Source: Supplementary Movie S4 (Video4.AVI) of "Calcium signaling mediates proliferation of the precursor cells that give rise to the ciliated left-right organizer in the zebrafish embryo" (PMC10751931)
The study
The authors use live zebrafish embryos to study dorsal forerunner cells (DFCs), the precursors of Kupffer's vesicle, the ciliated left-right organizer. They use drugs, fixed-tissue staining and live calcium imaging.

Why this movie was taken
It is part of the basic description of calcium in untreated wild-type embryos, starting at 60% epiboly. Embryos are Tg(act2b:GCaMP6f); Tg(sox17:EGFP-caax). GCaMP6f, a fast calcium sensor, is in all cells, including those around and over the DFCs, and brightens when calcium rises. Membrane-targeted EGFP outlines DFCs. Both signals appear in one cyan hot colour table (bar 0-255: dark to blue, cyan, white), so bright outlines are the membrane label. Single panel, spinning disk confocal, maximum projection of the whole DFC cluster. 41 frames, about 15 s apart, 10 min; clock is hours:minutes:seconds.milliseconds. Scale bar 10 µm.

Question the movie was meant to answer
Does calcium signal change over time in DFCs and the cells around them, and if so where, when and for how long?

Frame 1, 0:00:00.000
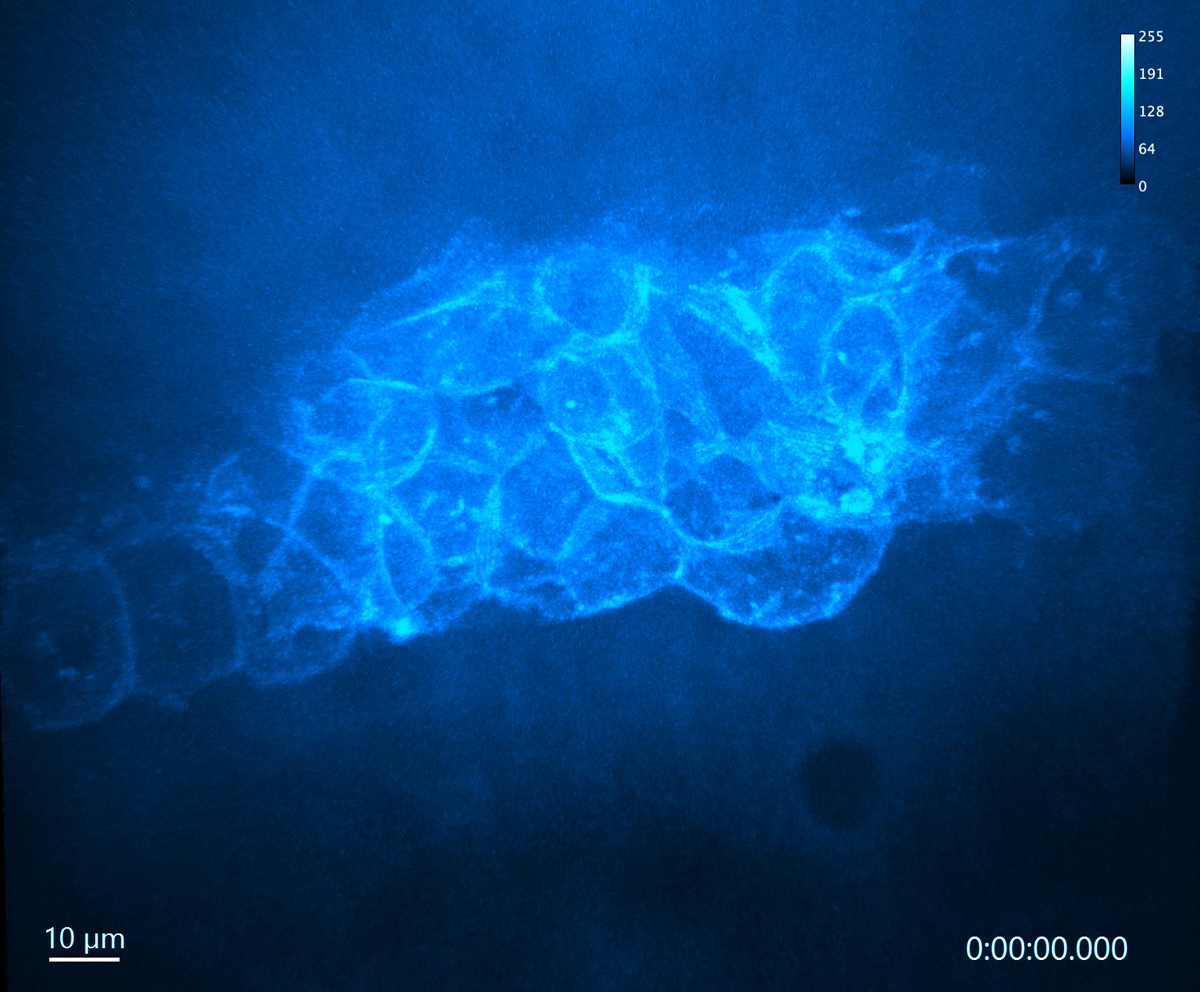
The dorsal forerunner cells are gathered in a cohesive cluster at 60% epiboly, with no cell showing an obvious calcium surge. In zebrafish, these roughly two dozen cells travel toward the vegetal pole ahead of the dorsal blastoderm margin, between the enveloping layer and the yolk. A subset keeps apical contacts with the enveloping layer and yolk syncytial layer, so the spreading enveloping layer pulls them along and the detached cells follow their neighbours (PMC8460252). Later they form Kupffer's vesicle, whose cilia drive the flow that sets left-right asymmetry.

Calcium released from internal stores or entering across the membrane could influence the cells' adhesion, motility or division. GCaMP6f should reveal such rises as a brief filling of whole cells, in the DFCs or in the unoutlined cells over and around them.

Here, membrane EGFP shows tightly apposed, rounded to polygonal DFCs, with fine protrusions at the cluster's edge and fainter, looser cells at both flanks. The smooth, sharply bounded side probably faces the yolk and the direction of travel, while the hazy signal on the opposite side probably comes from blastoderm cells. The brightest patches lie along junctions, so they probably reflect overlapping or folded membrane. Cell interiors are moderate and fairly even, consistent with resting calcium, though one frame cannot separate this from EGFP.

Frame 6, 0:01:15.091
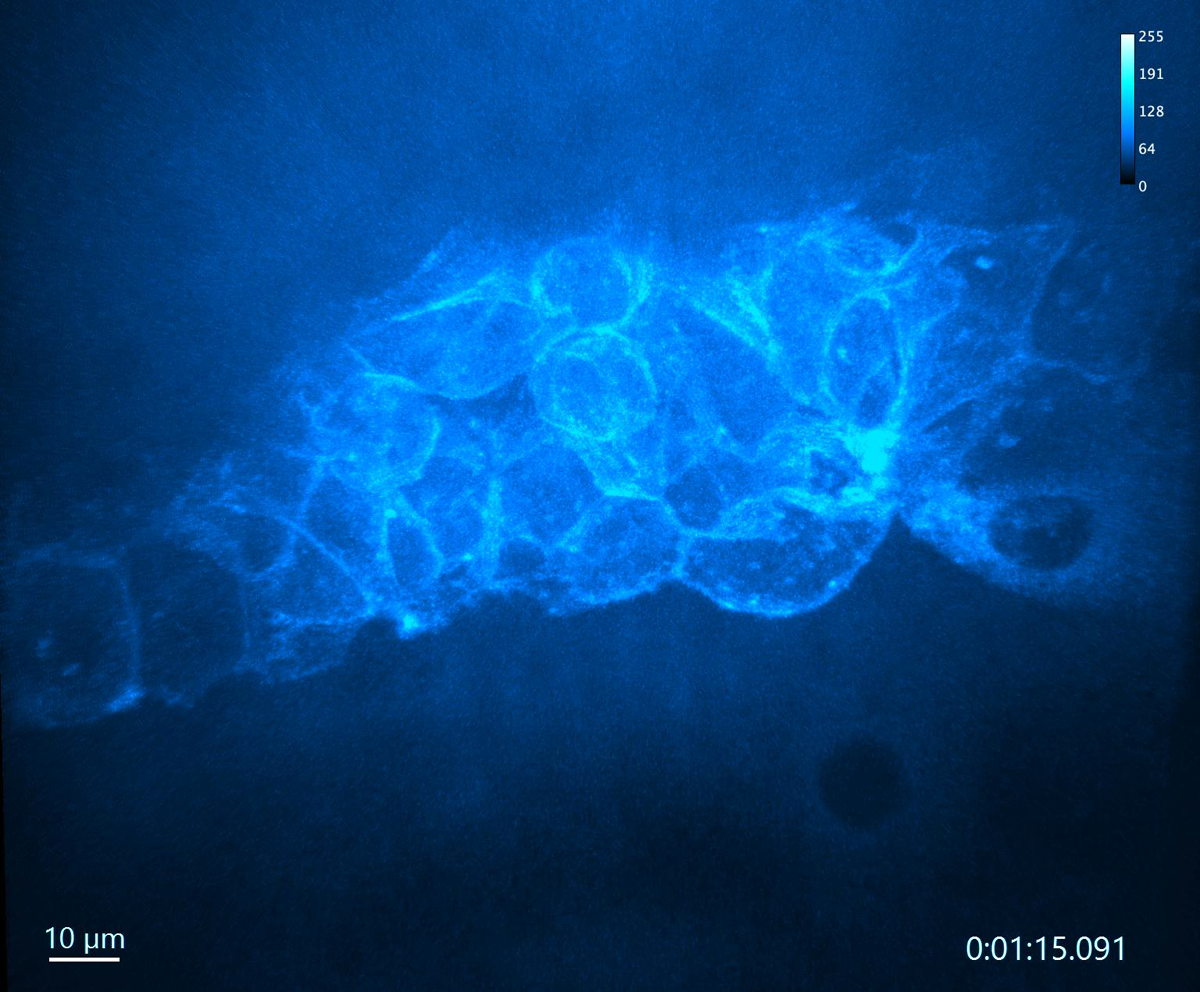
The cluster and its flanks are now producing brief, separate calcium surges. At 0:30, GCaMP6f fills an area at the cluster's leading, yolk-facing edge that spans at least two DFC outlines. That area was quiet at 0:15 and is back to baseline by 0:45, so the rise lasted less than about 30 seconds. It probably reflects a burst of release from internal stores, or of entry, followed by rapid pumping back out. Because it crosses EGFP borders, one overlying enveloping-layer cell could have fired, or adjoining DFCs together.

At 0:45 only small flares appear, along the leading margin of the loose cells at one flank and beside the junctional patch at the other. Neither adjoins the first site, which gives no sign of a spreading wave.

At 1:15 a second broad surge begins at the flank. A previously faint, broad cell abutting the cluster brightens around a dark oval, probably its nucleus excluding the sensor. The signal is strongest beside the DFC contact, where the junctional patch also brightens. The cell may be enveloping layer or a loose DFC.

Meanwhile, one central DFC has become rounder, possibly ahead of division, though rearrangement could do the same.

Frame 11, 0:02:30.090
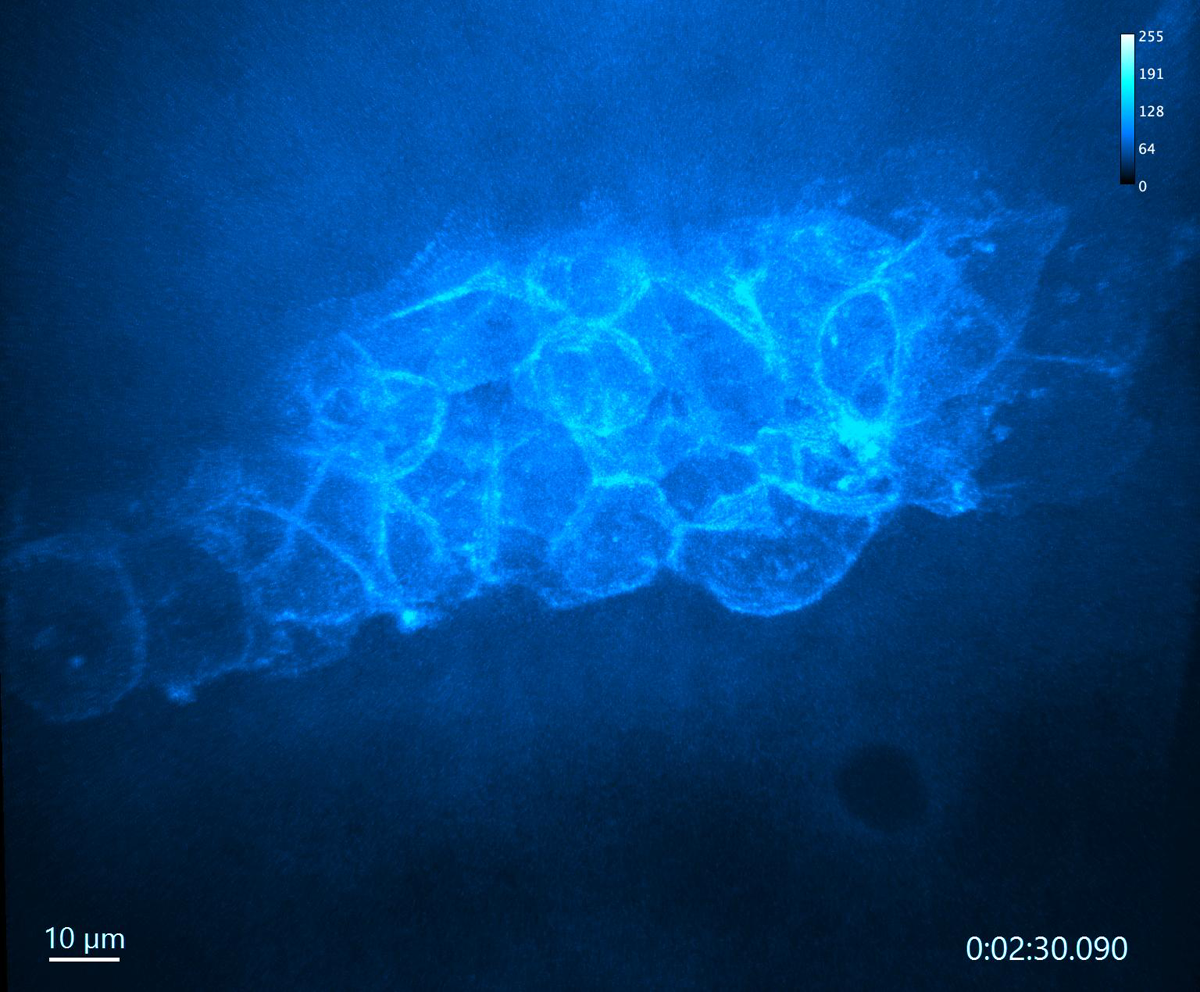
The cluster and its surroundings keep producing short, separate calcium surges, then become nearly quiet. The flank cell that fired at 1:15 is back to baseline by 1:30, so its high-calcium state was seen in only one frame. At 1:30 two sites rise together. A diffuse rise at the opposite flank spills past the EGFP outlines, so it probably includes an unoutlined cell over or beside the DFCs. A smaller one fills part of a leading-edge DFC outline and leaks slightly past its free margin. By 1:45 both have faded and a weaker glow sits among DFCs nearer the cluster's middle; by 2:00 only a small corner on the leading edge flares. At 2:30 signal begins to rise in a distant flank territory at the border of the view.

The 1:30 and 1:45 rises could be linked by a signal passed between neighbours, but the sampling is too coarse to distinguish this from independent firing.

The junctional patch brightens slightly by 2:30 without a surge beside it, so its earlier brightening is weak evidence for calcium. DFC membrane fringes again occupy the contact where the flank cell fired; they were there before 1:15, so the surge masked or briefly displaced them. The central rounded DFC has not divided.

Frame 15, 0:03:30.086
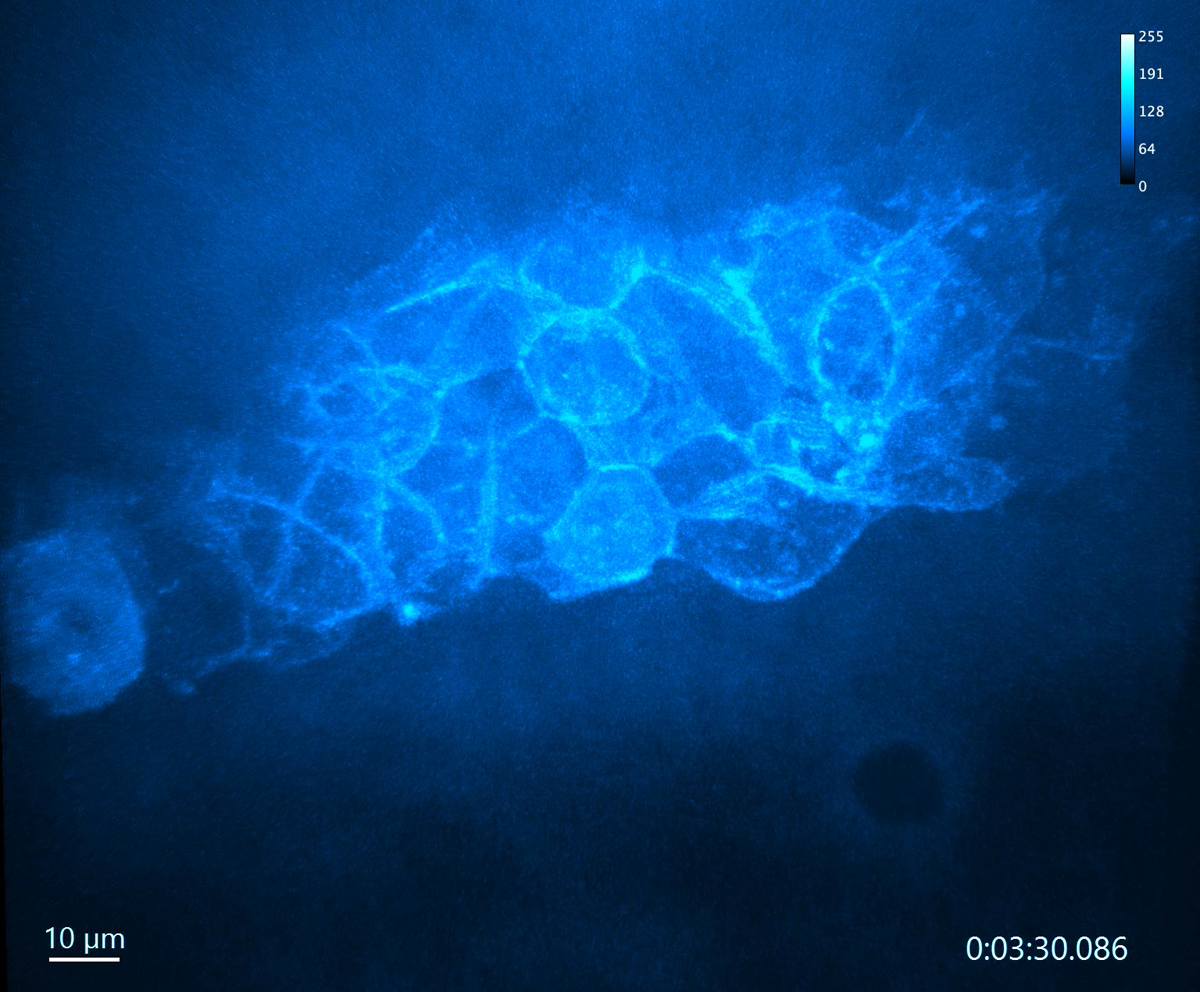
Calcium surges resume at full strength, first in cells around and over the DFCs, then in cells with DFC outlines. At 2:45 GCaMP6f fills two separate, sharply bounded areas at one flank that match no EGFP outline, so they are probably enveloping-layer cells. The one at the border of the view had begun to rise by 2:30. At 3:00 the strongest surge so far covers several DFC outlines around two dark ovals, probably nuclei. Its size suggests two coupled or sister enveloping-layer cells, or one binucleate cell, although DFCs firing together remain possible. All have faded one frame later, when only a small flare marks the contact of the flank cell that fired at 1:15. The leading-edge corner that flared at 2:00 flares again at 3:00.

At 3:30 calcium rises through a loose cell at the opposite flank and, more weakly, in a leading-edge DFC. The leading-edge signal stops at the cell's EGFP border, the best evidence yet that DFCs themselves fire. The loose cell fills to its outline too, but a fainter glow continues past it toward the blastoderm, so an overlying cell is not excluded. The distant sites argue against one continuous wave, but coarse sampling could miss fast spread. The central rounded DFC remains undivided.

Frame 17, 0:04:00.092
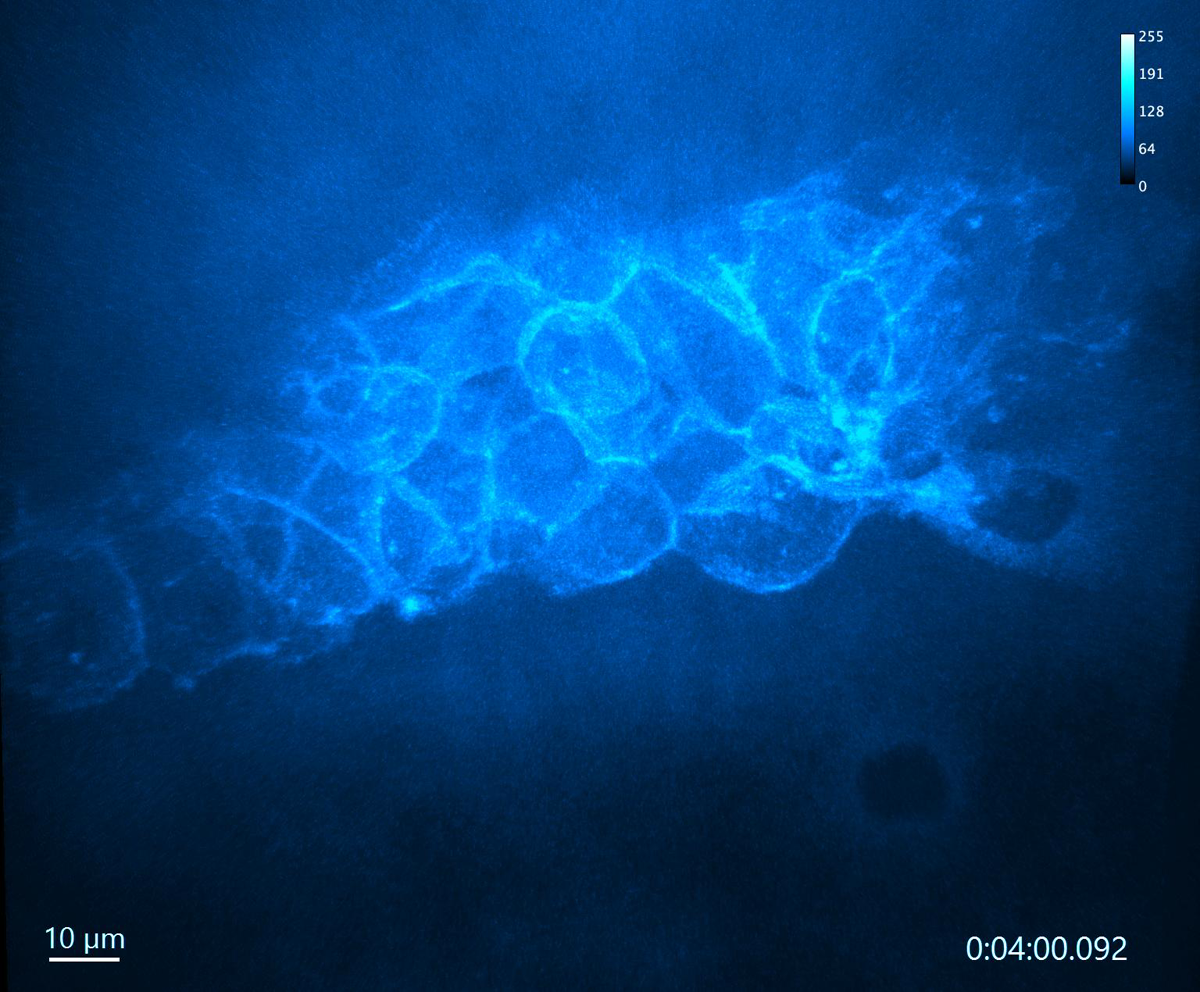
Brief calcium surges continue, and one flank cell may now be firing for a second time. Both cells that were high at 3:30 are back to baseline by 3:45. The loose cell keeps its EGFP border after its interior dims, which confirms a DFC lies there, though not that it was the only cell firing.

Also at 3:45, GCaMP6f brightens a broad area toward the opposite flank. It runs from a DFC outline near the cluster's middle, over the near side of the large leading DFC, to the junctional patch, covering some 700 µm². Unlike the patch's earlier flicker, this fills area between the membranes, so it is probably calcium. It crosses EGFP borders and lies mostly within the larger territory that fired at 3:00, so part of that overlying territory may have refired more weakly, although several DFCs could have fired together.

By 4:00 it has largely faded, and signal appears in the adjoining flank territory, strongest at the DFC contact and surrounding a dark oval, probably a nucleus. That pattern closely overlaps the 1:15 surge, so the same cell may have refired after about 2 min 45 s. The order fits a signal passed outward between neighbours, but two independent surges remain possible. The DFC lobe at that contact is no longer distinct, either retracted or masked by the surge.

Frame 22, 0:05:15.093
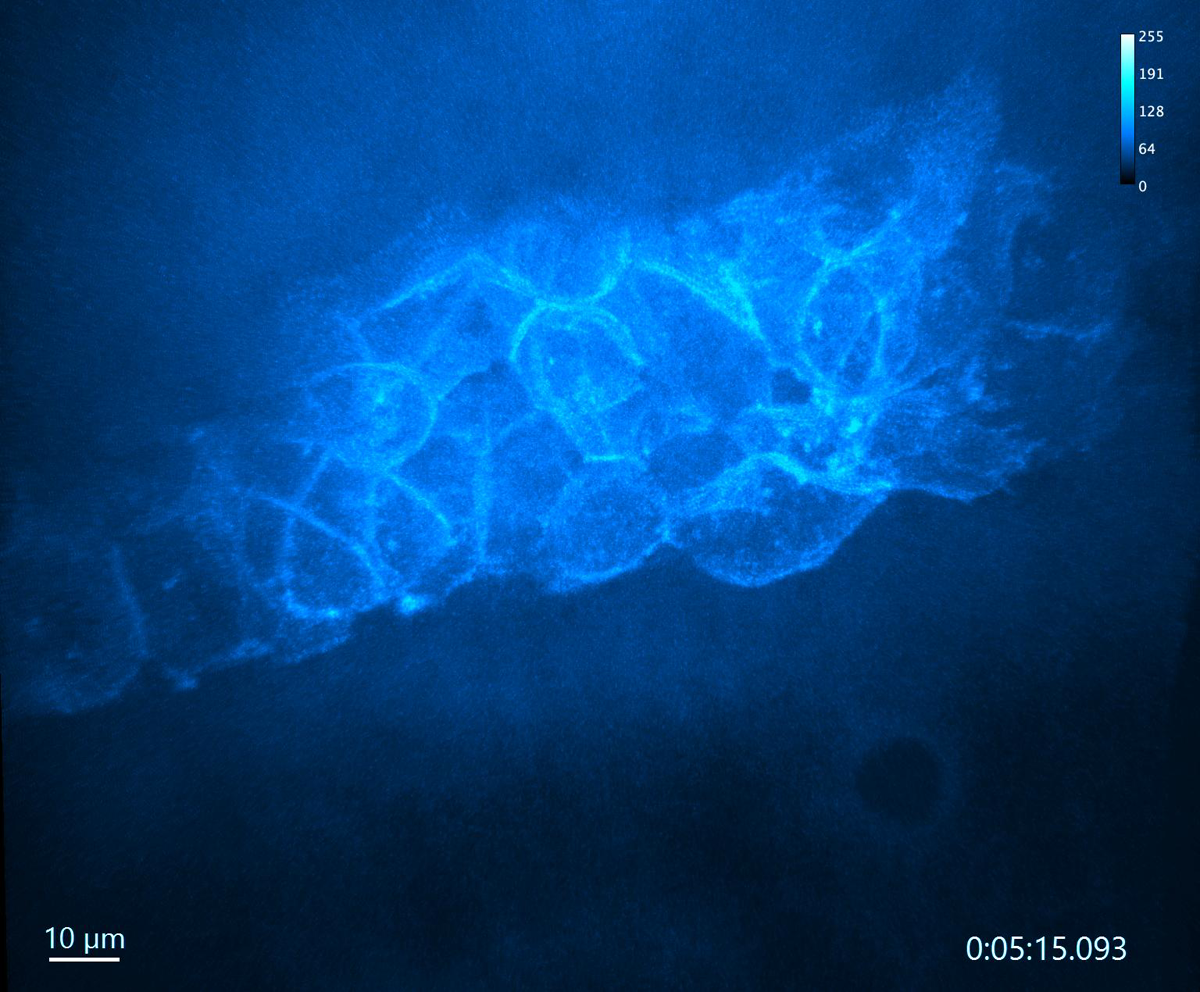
Flank territories are now firing repeatedly, while the middle of the cluster stays near resting calcium. At 4:15 GCaMP6f rises at the far flank over the loose DFC that was lit at 3:30, and it is dim again by 4:30. This time the signal surrounds a dark oval and runs clearly past the EGFP outline, about 10 µm toward the blastoderm and slightly toward the cluster. A larger overlying cell, probably enveloping layer, is therefore the likelier source. The opposite flank territory is quiet at 4:15 and 4:30, brightens around the same oval at 4:45 and is back to baseline by 5:00. Surges at 1:15, 4:00 and 4:45 therefore suggest irregular reuse of one cell's calcium machinery, not a fixed rhythm.

The neighbouring DFC lobe is present at 4:15, indistinct at 4:45 and present again by 5:00. Masking, suggested earlier, now looks less likely, because its area dims and a maximum projection should preserve bright membrane. Calcium-linked contraction could retract it, but a depth shift could mimic both changes. Near the junctional patch a dark gap opens between DFCs, growing from about 4:15 to 5:00.

At 5:00 the leading-edge corner flares again. At 5:15 calcium rises in the sharply bounded territory beyond the DFC outlines that fired at 2:45, probably one enveloping-layer cell refiring after 2 min 30 s.

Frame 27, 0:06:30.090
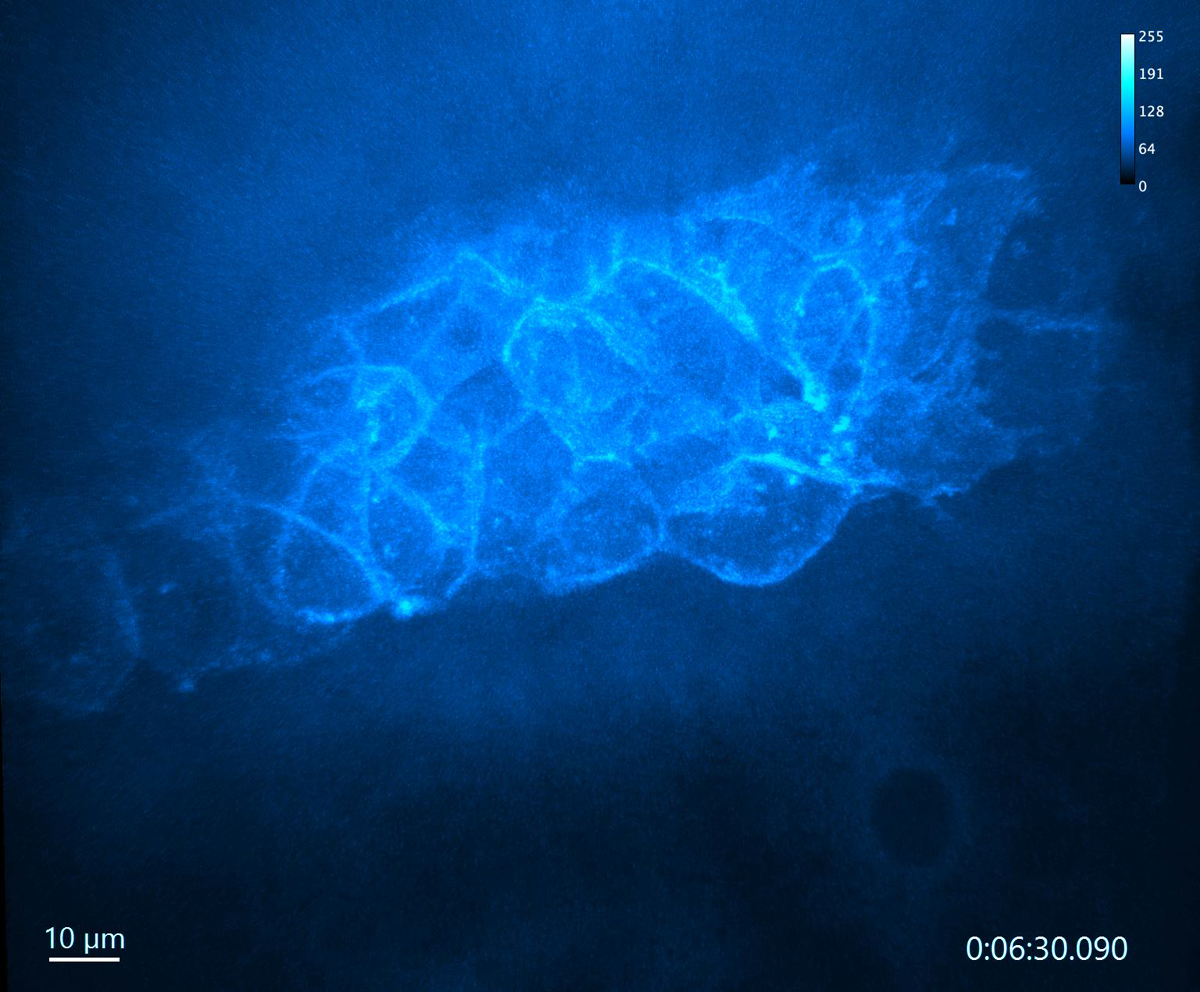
Calcium surges remain separate, and one now arises within the outlined cluster. The probable enveloping-layer surge of 5:15 is over by 5:30, when a weak rise spreads across DFC outlines at the opposite flank. At 5:45 the leading-edge corner beside it flares strongly, with signal running inward as a wedge along a DFC border, then shrinks by 6:00. This corner also flared at 2:00, 3:00 and 5:00, so recurrent local calcium is plausible, although folded membrane could contribute. At 6:15 GCaMP6f fills a broad territory just behind the corner, then returns to baseline by 6:30. One side follows a DFC border, but the signal crosses other EGFP outlines, so an overlying enveloping-layer cell, or several DFCs firing together, could explain it. At 6:15 a second, partial rise lights the margin of the loose flank cell, about 50 µm away, with no lit path between them.

Near the junctional patch, the dark gap between DFCs stays open at roughly 15 µm² until 6:15, then shrinks by about half at 6:30, probably as neighbouring membranes slide together. No surge fills the DFCs around it, so this remodelling need not follow a large calcium rise. The central rounded DFC now looks less circular and remains undivided, which weakens the idea that it was preparing to divide.

